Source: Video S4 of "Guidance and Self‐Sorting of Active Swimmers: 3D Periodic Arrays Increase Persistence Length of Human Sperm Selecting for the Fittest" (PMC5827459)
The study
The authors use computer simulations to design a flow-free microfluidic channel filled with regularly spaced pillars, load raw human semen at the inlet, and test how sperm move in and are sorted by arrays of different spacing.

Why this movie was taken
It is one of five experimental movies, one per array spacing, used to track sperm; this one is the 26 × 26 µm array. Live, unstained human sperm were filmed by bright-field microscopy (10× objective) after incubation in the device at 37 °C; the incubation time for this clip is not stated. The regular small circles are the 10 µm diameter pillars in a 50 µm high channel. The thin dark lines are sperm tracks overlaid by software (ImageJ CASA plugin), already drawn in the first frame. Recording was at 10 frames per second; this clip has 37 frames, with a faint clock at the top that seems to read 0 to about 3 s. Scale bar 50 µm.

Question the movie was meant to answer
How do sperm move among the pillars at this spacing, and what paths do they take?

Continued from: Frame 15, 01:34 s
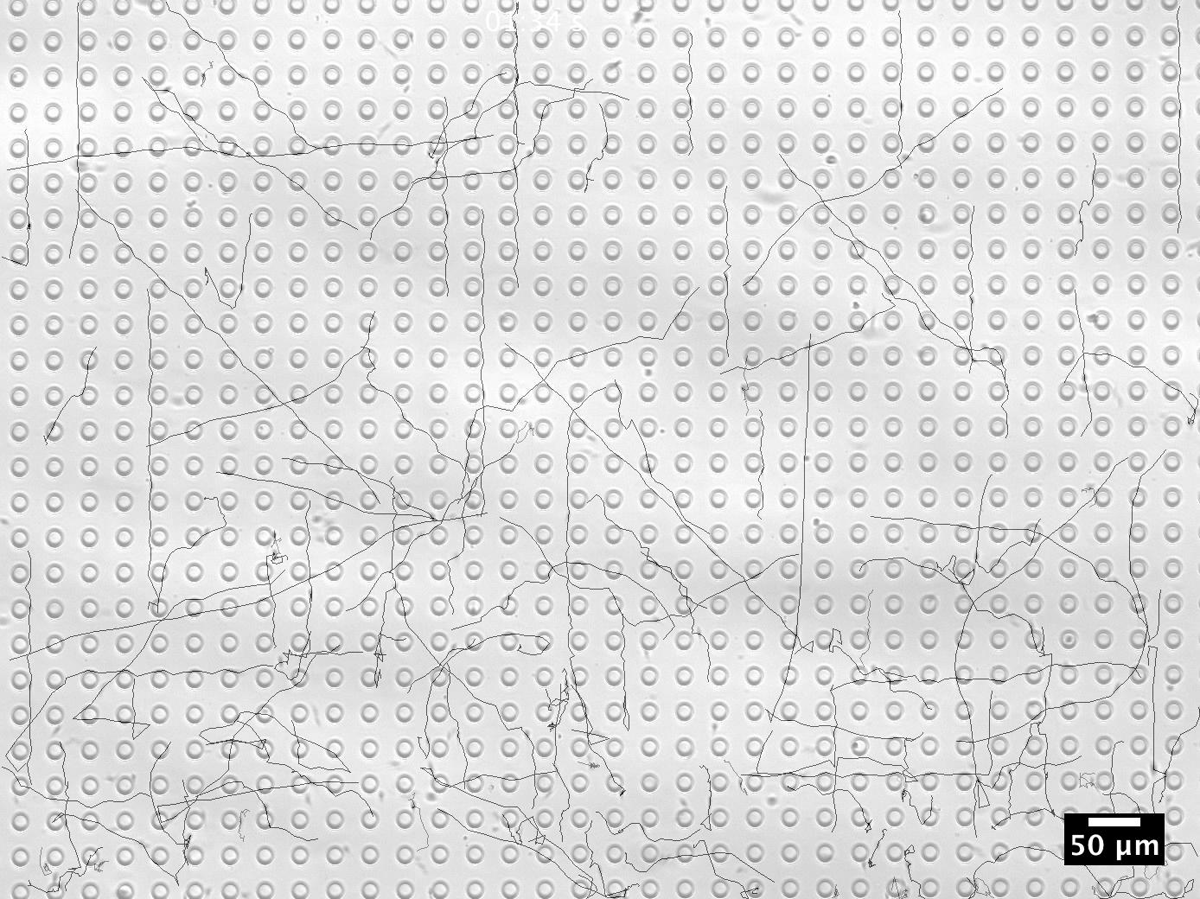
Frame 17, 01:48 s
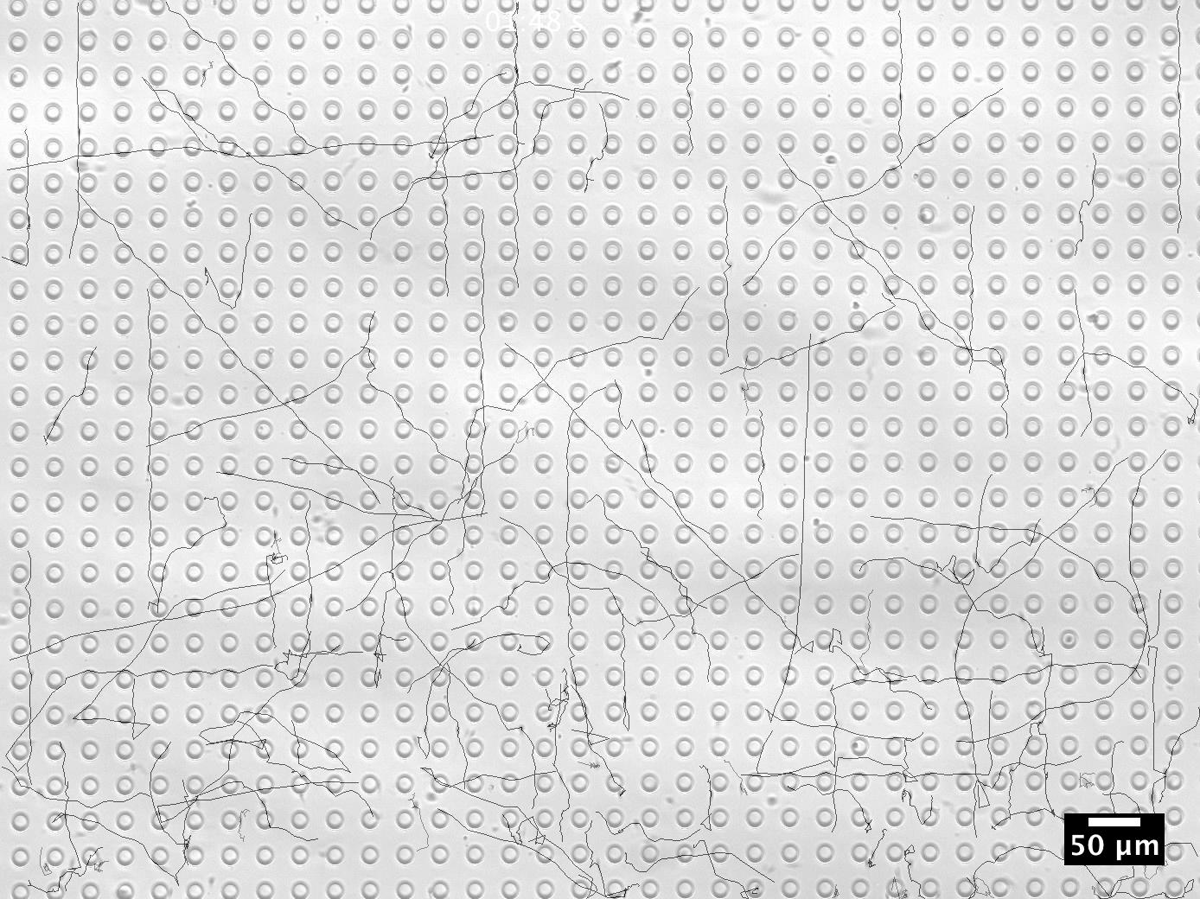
The sperm that turned beside a pillar now appears inside that pillar's outline as it climbs. Since a cell cannot swim through a solid post, it is probably passing at another depth, or refraction at the post's edge displaces its image. Row and oblique swimmers also cross pillar outlines elsewhere. Such crossings follow visible cells and therefore need not be linking mistakes.

Column climbers behave differently: their heads skirt the pillars and rarely lie over them. Two populations may therefore share the channel, one pressed against the post walls and truly steered by them, and another swimming where the posts hinder it little. Depth is not measured here, so this separation remains a working idea, but it would explain why fast cells keep their headings while climbers weave.

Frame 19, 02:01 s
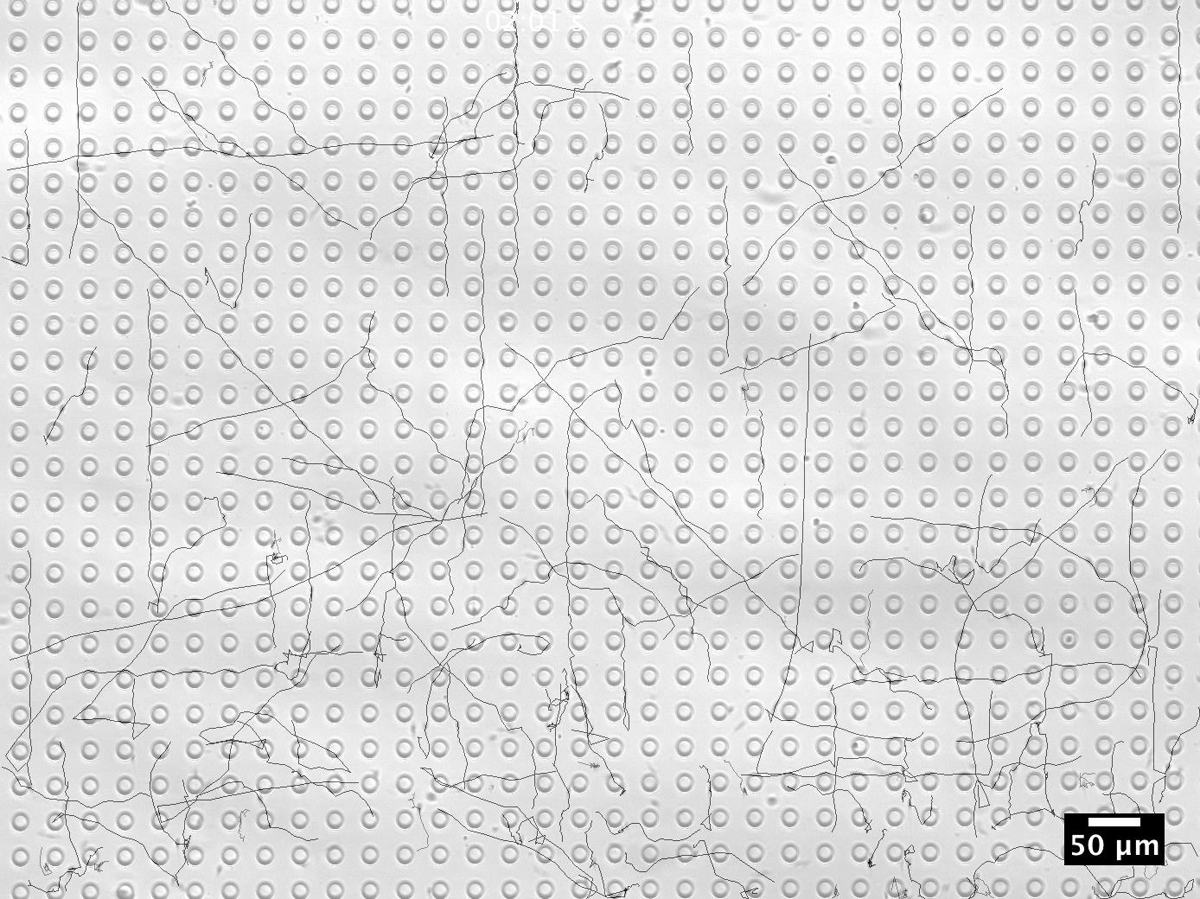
One sperm in the sparse half of the array is moving backward. Its head points toward the sparse end and its tail trails toward the crowded end, yet since the start of the movie it has moved tail-first along a column by about 70 µm, at roughly 38 µm/s, and it is now sliding past the side of a pillar. Sperm do not normally swim in reverse at such speed, so a current toward the crowded end is probably carrying it while its own beat is too weak, or too unsteady, to hold against it.

This supports the drift suggested by the tilted row swimmers and puts its strength at a few tens of micrometres per second. It also fits upstream orientation, known in human sperm as rheotaxis, a largely passive turning of the cell by flow on head and tail (PMC4804285). The device was meant to be flow-free, so the current is my inference.

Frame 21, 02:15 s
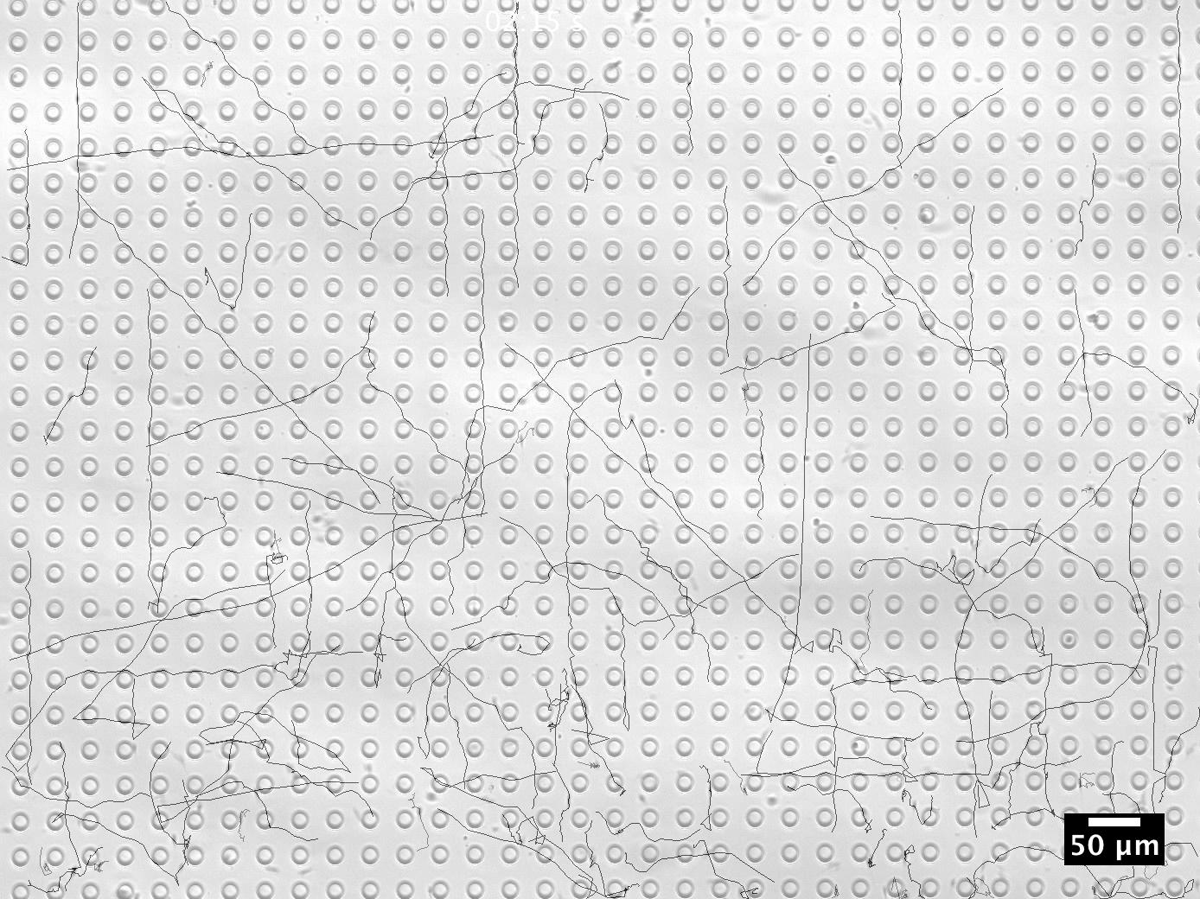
The backward-drifting sperm has almost stopped just downstream of a pillar, moving only a few micrometres over this 0.2 s or so, with its head still near the post. A pillar slows the fluid close to it and shelters a small wake, so a sperm that could not hold its place in the open lane may be able to do so here. Contact between head and post could do the same.

Meanwhile a fast, blurred sperm runs down the diagonal lane toward it, still at about 200 µm/s. The two nearby cells therefore fare very differently, one nearly at rest beside a post and the other crossing several pillar intervals in a few tenths of a second. The pale cluster elsewhere in the array keeps its place.

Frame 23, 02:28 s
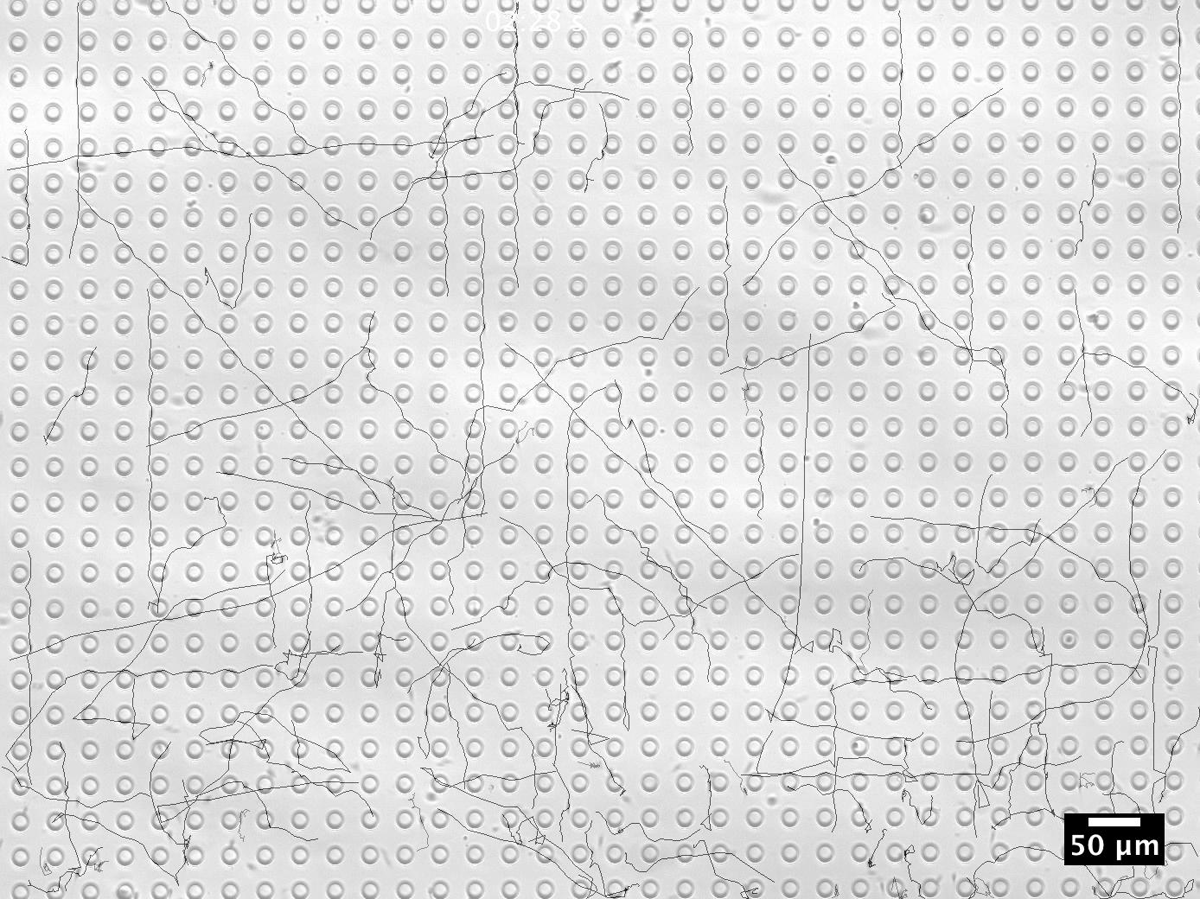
The sperm that stalled beside a pillar now turns: its head moves along the downstream face of the post and swings toward the next column. In the same moment the fast diagonal swimmer sweeps past within a few micrometres of it. Fluid pushed by that swimmer, or a brief touch, could have nudged the turn, but the resting cell was already beginning to shift, so a renewed beat or leverage against the post is equally plausible.

This is one of the clearest pillar encounters in the movie. The post does not trap the cell, and the cell does not simply rebound; it slides along the curved wall while changing heading. A wall this small offers only a short surface, which would favour brief pivoting over sustained following.

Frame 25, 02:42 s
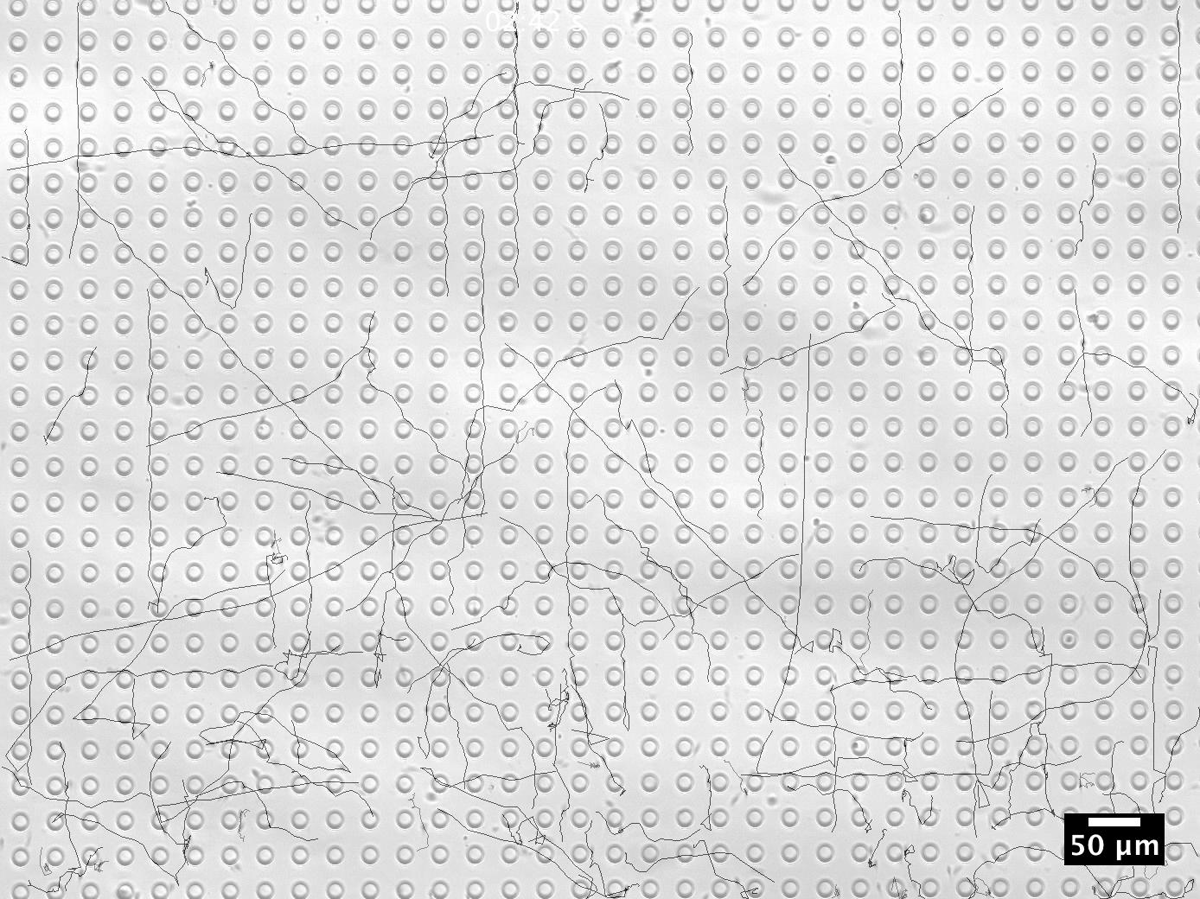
Having come round the downstream face of the pillar, the same sperm now swims forward on the other side, head first toward the sparse end, at roughly 55 µm/s. It was therefore alive throughout and not merely debris in a drift. Its whole encounter reversed a tail-first slide into upstream swimming and shifted the cell into the neighbouring column. Recovery of a stronger beat, shelter behind the post and leverage against the wall could each have contributed, and the movie cannot rank them.

The fast diagonal swimmer has gone on without a visible change of course. One nearby track in the crowded region still has a long straight leg between sharp corners that would need a speed far beyond human sperm if crossed in one frame, so some drawn paths probably do join different cells even though most follow visible swimmers.

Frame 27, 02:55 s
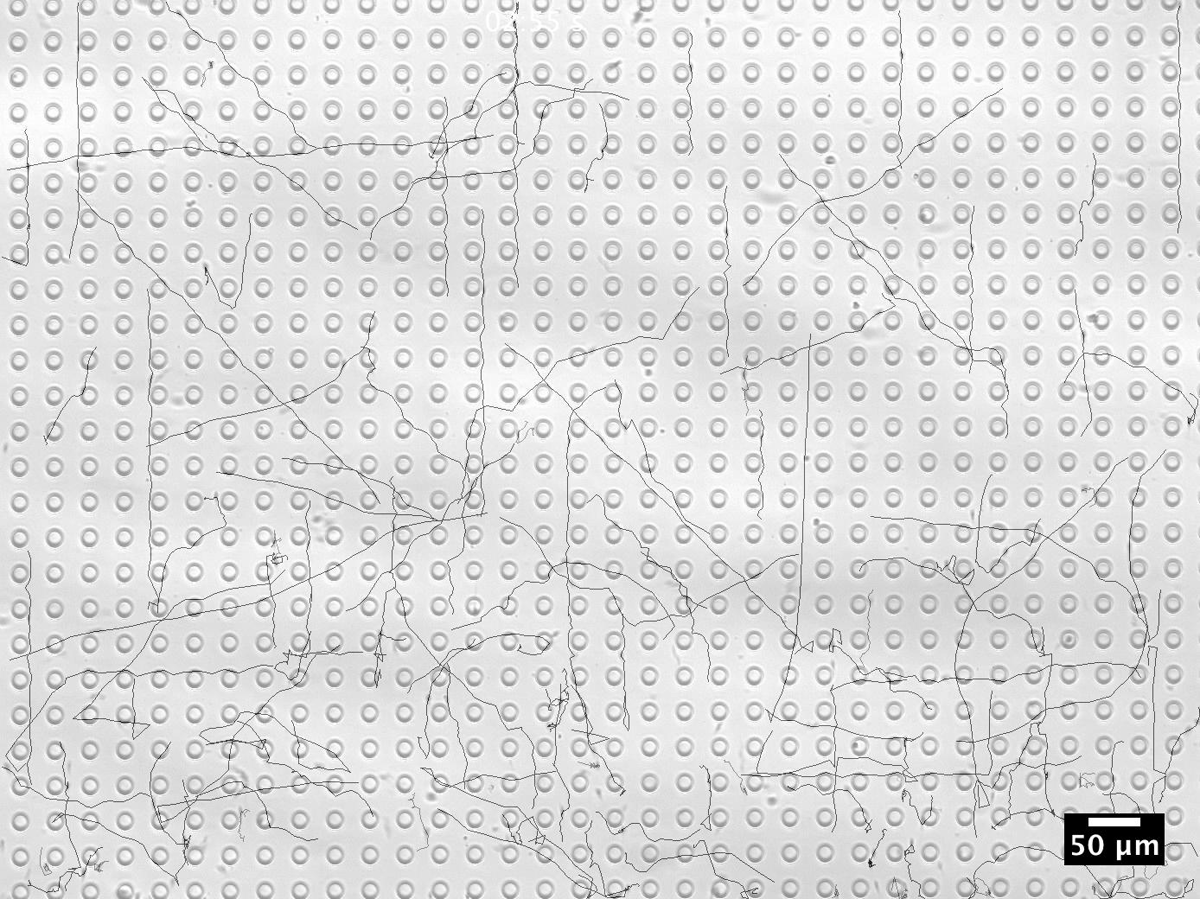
Sperm continue to sort themselves by direction and speed. Column-aligned cells nearly all climb toward the sparse end, slowly and close to pillars, while the fast blurred cells run obliquely or down columns toward the crowded end; another of these has just entered from the sparse end at about 170 µm/s. A square lattice offers rows and columns equally, so geometry alone should not make columns so favoured in one direction.

A weak current along the columns could explain both. Near a wall, sheared flow turns sperm upstream and the wall holds them there, whereas cells away from walls are carried downstream; human sperm swim upstream along channel walls in other experiments (PMC4031982). Entry heading must also matter, since cells loaded at one end naturally travel away from it. The inlet's position is not given, so I cannot separate the two fully.

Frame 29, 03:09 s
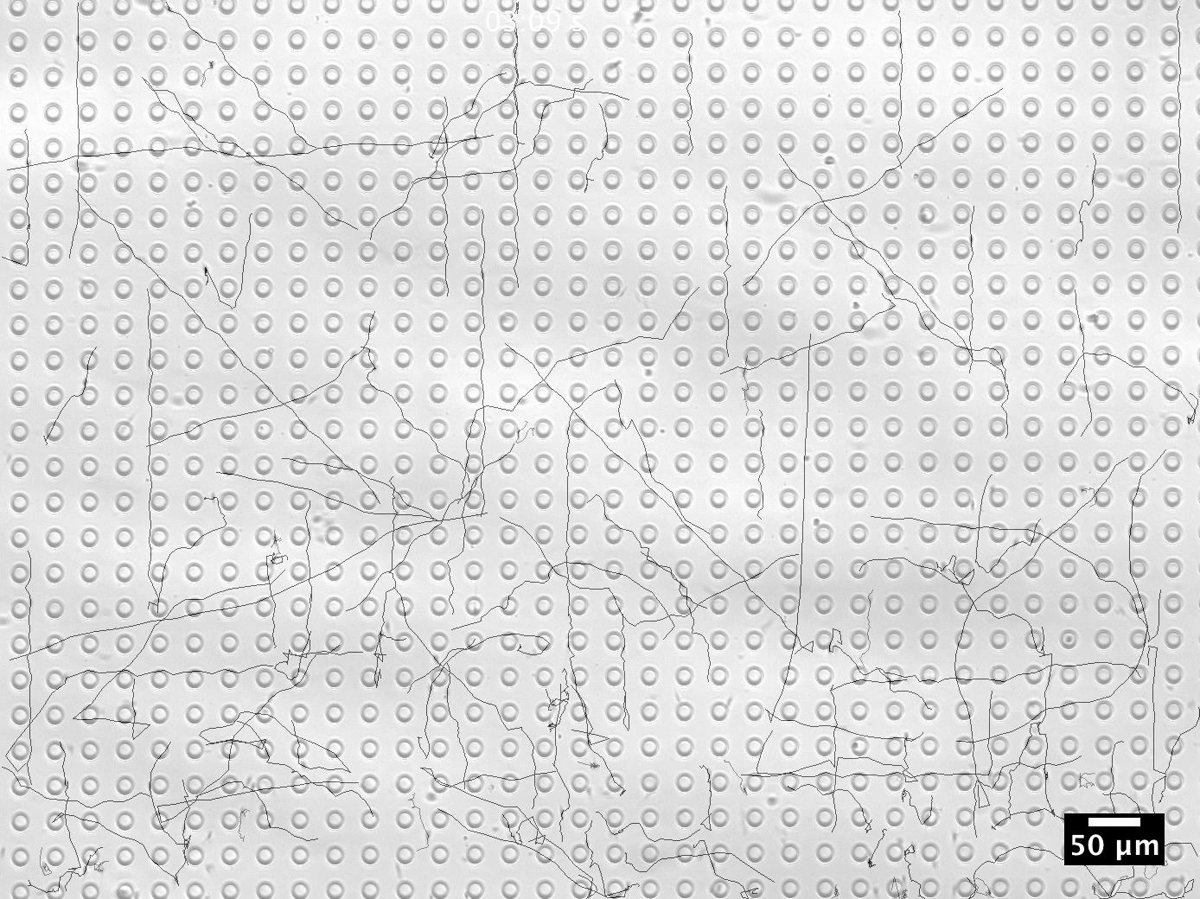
A sperm in the left part of the array is holding station. It climbed beside a pillar and then crossed obliquely earlier in the movie, but its head now hardly moves while still pointing upstream, with the tail trailing behind. Swimming that just balances the probable current would hold it there, and so would a tail tip caught on the surface. The sperm that had turned round a pillar has likewise stopped gaining ground.

This changes what stillness means. At a sperm's size, water's viscosity stops a cell almost the moment its flagellum stops pushing, so in truly still fluid a dead cell could rest anywhere. In a current of tens of micrometres per second, loose cells should drift, as one did. Material that never shifts, such as the pale cluster, is therefore probably attached, or settled where flow near the floor is very weak.

